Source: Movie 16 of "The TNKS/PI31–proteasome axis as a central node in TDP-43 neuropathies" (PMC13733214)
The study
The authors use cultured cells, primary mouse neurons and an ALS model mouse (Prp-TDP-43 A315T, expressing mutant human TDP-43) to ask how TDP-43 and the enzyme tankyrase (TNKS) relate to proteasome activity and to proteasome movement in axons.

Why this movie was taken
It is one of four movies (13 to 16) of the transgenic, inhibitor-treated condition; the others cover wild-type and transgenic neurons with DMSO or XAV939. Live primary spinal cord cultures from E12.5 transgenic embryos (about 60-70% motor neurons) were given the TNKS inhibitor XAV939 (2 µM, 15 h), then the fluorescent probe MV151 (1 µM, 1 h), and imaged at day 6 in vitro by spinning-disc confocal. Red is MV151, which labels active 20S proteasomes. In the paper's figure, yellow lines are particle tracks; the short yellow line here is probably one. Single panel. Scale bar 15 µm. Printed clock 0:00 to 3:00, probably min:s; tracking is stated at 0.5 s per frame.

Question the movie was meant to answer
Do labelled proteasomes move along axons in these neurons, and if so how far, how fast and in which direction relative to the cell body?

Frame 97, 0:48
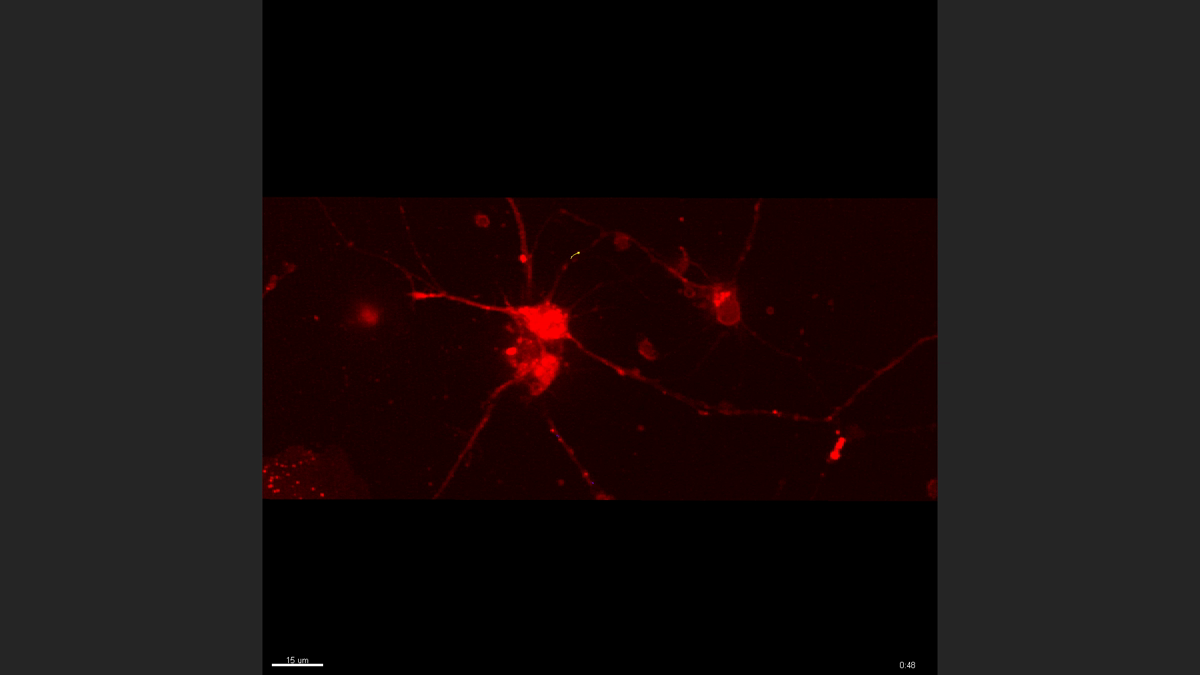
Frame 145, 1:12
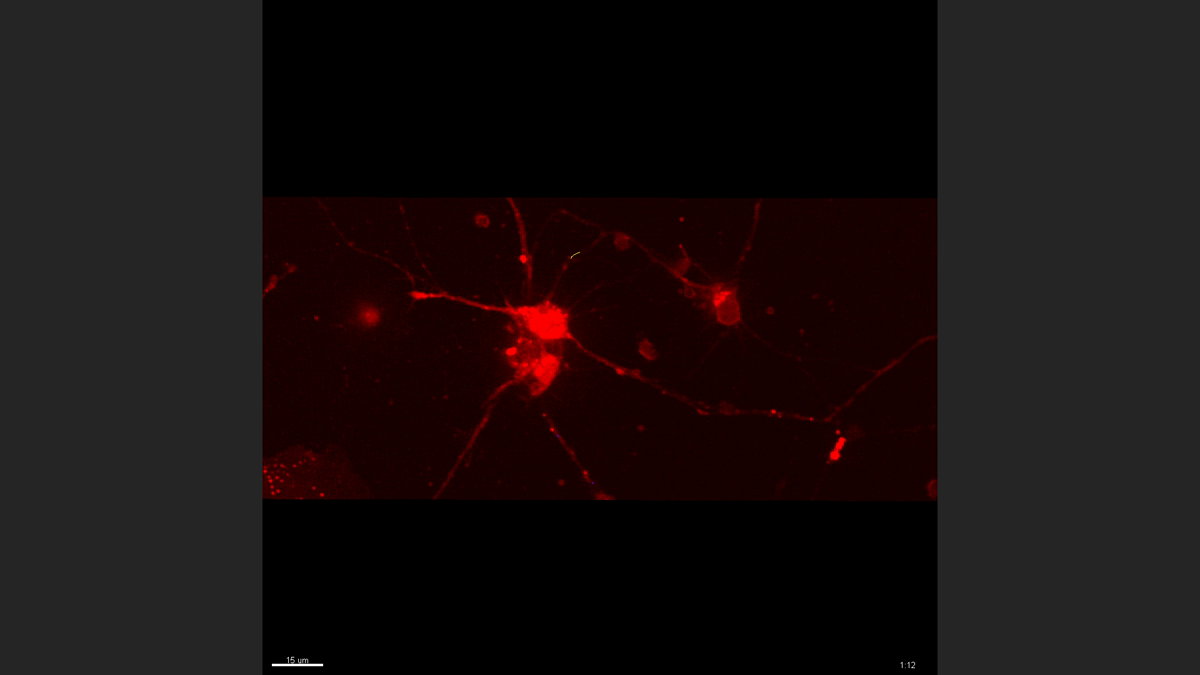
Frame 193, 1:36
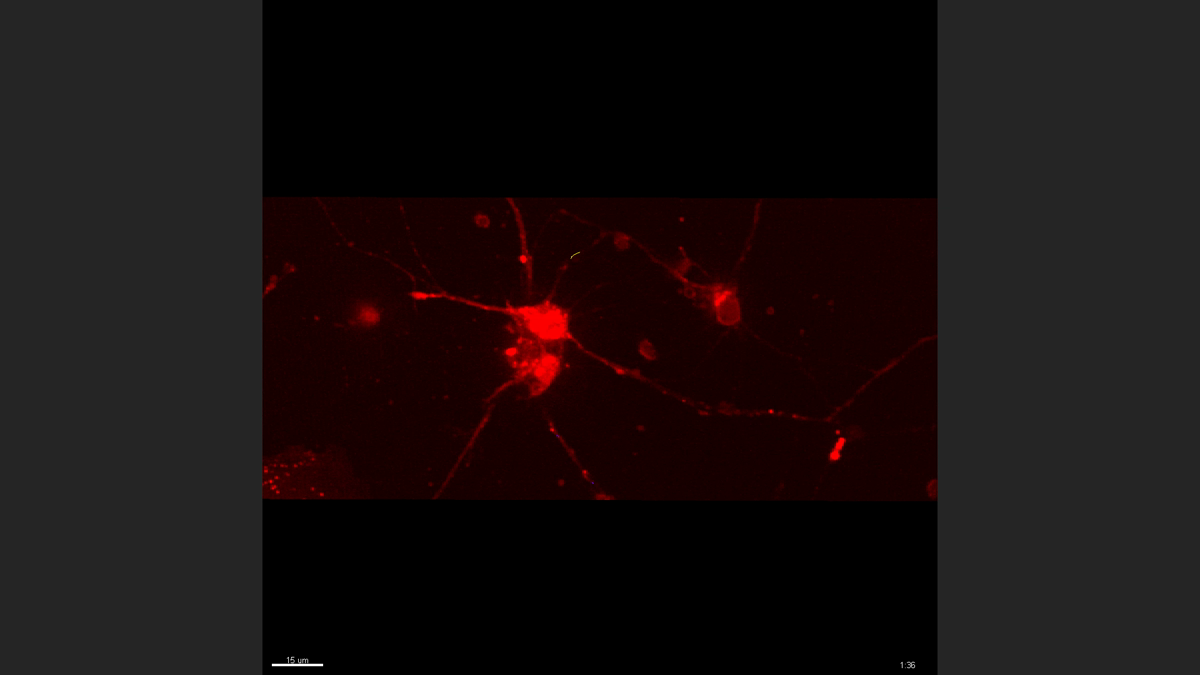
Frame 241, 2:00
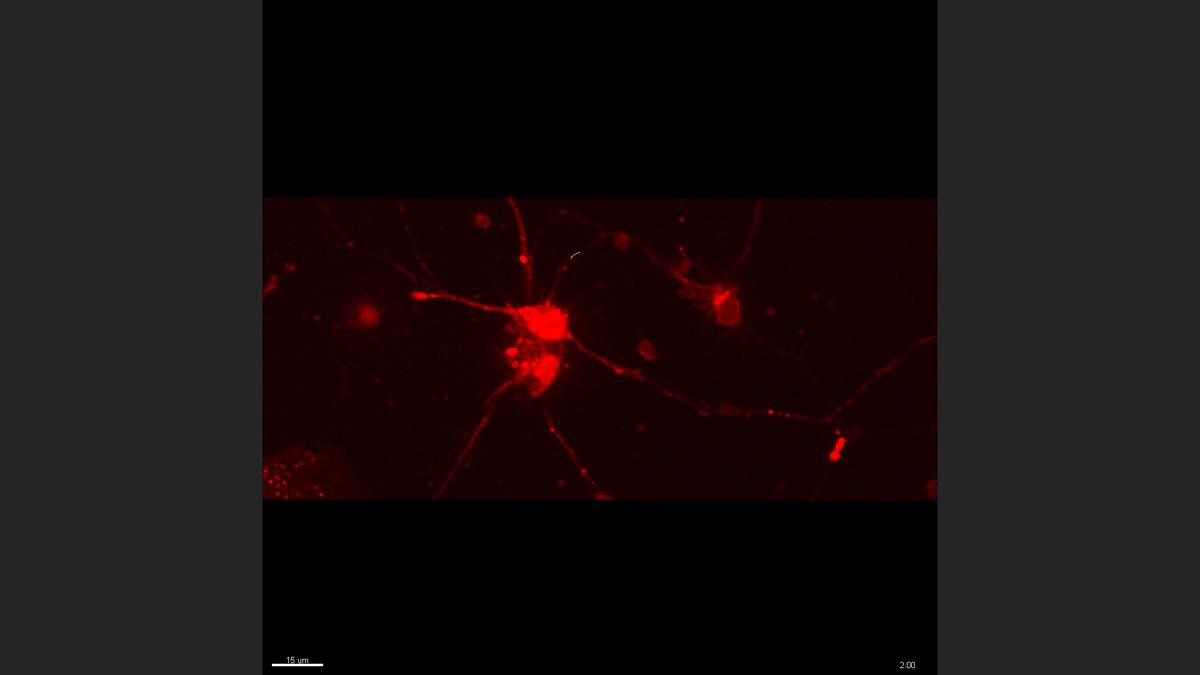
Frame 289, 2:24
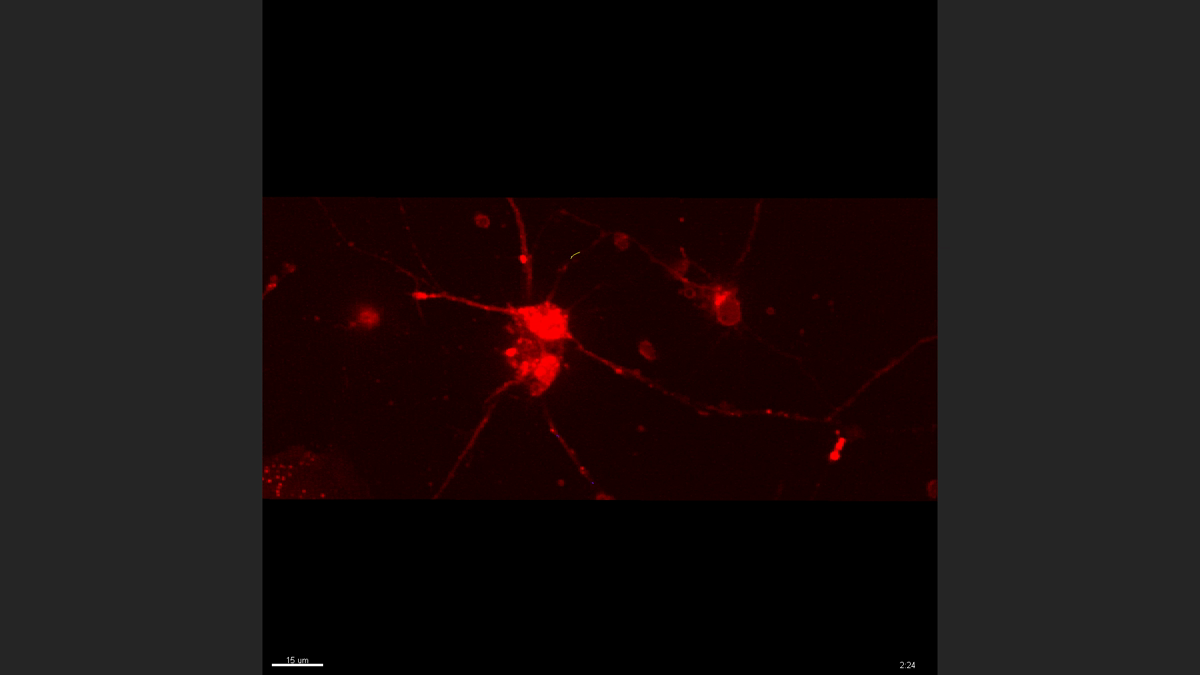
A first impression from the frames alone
A proteasome-rich swelling puts out a new fine process as its own outer edge draws back. Frames: the swelling is elongated early and looks more compact late. A fine side process goes from about 1 µm before 0:40 to about 5 µm by 2:00 and is plain in the late close-ups, while the outer edge withdraws 1-2 µm. Thin, dim neurites continue beyond the swelling. Inference: this resembles a branch point or a growth-cone-like region redistributing material into a new filopodium or branch. Local proteasomes could support such remodelling, but a swelling that rounds up could equally be an early dystrophic or retraction bulb. Known: local protein degradation contributes to growth cone turning and branching in other neurons.

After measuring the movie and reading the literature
Fine process appears beside a swollen neurite tip
In one neurite of one three-minute movie, a fine process about 5 µm long appears under a swollen tip just opposite a thin strand already touching it, and the movie cannot settle whether the process comes from the swelling or from that strand.

What would decide this finding, a z-stack plus separate membrane and actin labels, does not exist for this movie. What follows is one event at one swelling, with no clear second case in the five other movies looked at by eye.

The event is real. Nothing is measurable beneath the swollen tip until about 30 s; by 42 s a fine process about 3 µm long is there, and it is about 5 µm by 130 s. Three control regions lack such a rise, and drift is half a pixel. The swelling shortens and thickens, 5.4 by 2.3 to 4.6 by 2.8 µm, and its edge withdraws 0.6-1.2 µm. The first reader's order needs changing: the process arrives within one or two 6 s refreshes of the video codec, and most withdrawal comes some 90 s later.

Whose process is it? The first reader missed a thin neurite from the upper left whose filopodia-bearing thickening already touches the swelling on the opposite side. The process could be the far-side tip of that strand. After 80 s the limb above and the process below move the same way, and the process follows the limb better than it follows the swelling's edge. Late on, both brighten while other neurites lose signal. But several measurements go against this. In the first 38 s limb and process move in opposite directions; step-by-step correlation is weak; their brightness changes oppositely between about 45 and 105 s; and a straight line from the limb misses the process for most of the movie. A filopodium from the swelling itself is therefore almost as likely (about 40% against 45%), and a local swing into focus remains possible.

The bright segment's rear edge advances at 1.6-2.8 µm/min, in the range of published actin waves, whose arrival is accompanied by growth cone withdrawal. Its centroid, however, moves at only 0.46 µm/min, and the dimming behind is little more than general signal loss. So the wave comparison is a lead. That the strand pulls the swelling, that material passes from swelling to process, and that proteasomes help are all untested; bulb intensities do not show a transfer.

The paper uses these movies for particle speed and direction and, in the passages, legends and six supplementary pages seen, does not mention the event. Main figure images could not be opened. This looks like ordinary growth-cone or filopodial motility seen with an unusual label, and it says nothing about TDP-43 or tankyrase.

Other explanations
(1) The swelling, as a growth-cone-like tip or branch point, put out a filopodium (first reader): about 40%. For: the process meets the bulb, the bulb also has a leftward spike and rounds up, and the early opposite motion of limb and process fits independent filopodia. Against: later shared motion with the limb and none with the bulb edge. Redistribution from bulb to process is not shown: bulb-box signal rises 20.3k to 22.9k, then falls to 21.2k; the proximal box falls 22%, within the loss seen in control neurites (14-41%).

(2) A pre-existing process swinging or coming into focus: about 13%. For: about 3 µm appears in 6-12 s and there is no z-stack. Against: the widths of static puncta change little in general (most under 10%), though 2 of 9 (at 387,252 and 561,482) widen by about 15% over the whole movie; later stepwise elongation and changing forked tip. A local swing is not excluded.

(3) Codec, noise or drift: about 2%. Persists over all refresh frames from 85 on; controls lack the rise.

(4) Dystrophic or retraction bulb: not separable from (1) or (0.6-1.2 µm withdrawal) from passive pull.

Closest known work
PMC5741660 (opened, passages), the nearest: actin waves are growth-cone-like, filopodia-bearing structures moving at about 2-3 µm/min (mean 2.2 ± 0.4); the growth cone withdraws as the wave arrives, by about 15-20 µm, then merges and enlarges. Same: filopodia-bearing form, rear-edge speed (1.6-2.8 µm/min). Differs: DIV1-2 hippocampal neurons, actin or membrane label, many waves over hours, same neurite; here one event in 3 min at DIV6 with a proteasome probe, 0.6-1.2 µm withdrawal, possibly two neurites, and a centroid speed of only 0.46 µm/min.

PMC4805541 (opened, passages): actin waves at 2-3 µm/min with filopodia and lamellipodia from the shaft; same differences.

Not opened, abstracts only: PMC8714070 (branches arise from filopodia, lamellipodia or growth cone splitting), PMC7059091 (proteasomal degradation in growth cones), PMC3288056 (growth cone proteome).

Left as new: only that one such event is visible with MV151.

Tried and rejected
Came out against my first reading: limb-process co-motion (raw r=0.97) is mostly trend, and the two move oppositely at 42-80 s; brightening is not shared at 45-105 s; dimming of the thin neurite is little more than in controls (ratio 0.5 versus 0.59-0.86); the centroid moves 0.46 and not 2 µm/min. I dropped the claim that the strand and process move and brighten together throughout, and lowered that explanation from 60% to 45%.

Also rejected: redistribution from the bulb; straight-line continuity of limb and process; drift, codec and general focus as causes. A first tip tracker gave false lengths of 7-8.5 µm and was replaced. First crop used wrong coordinates.

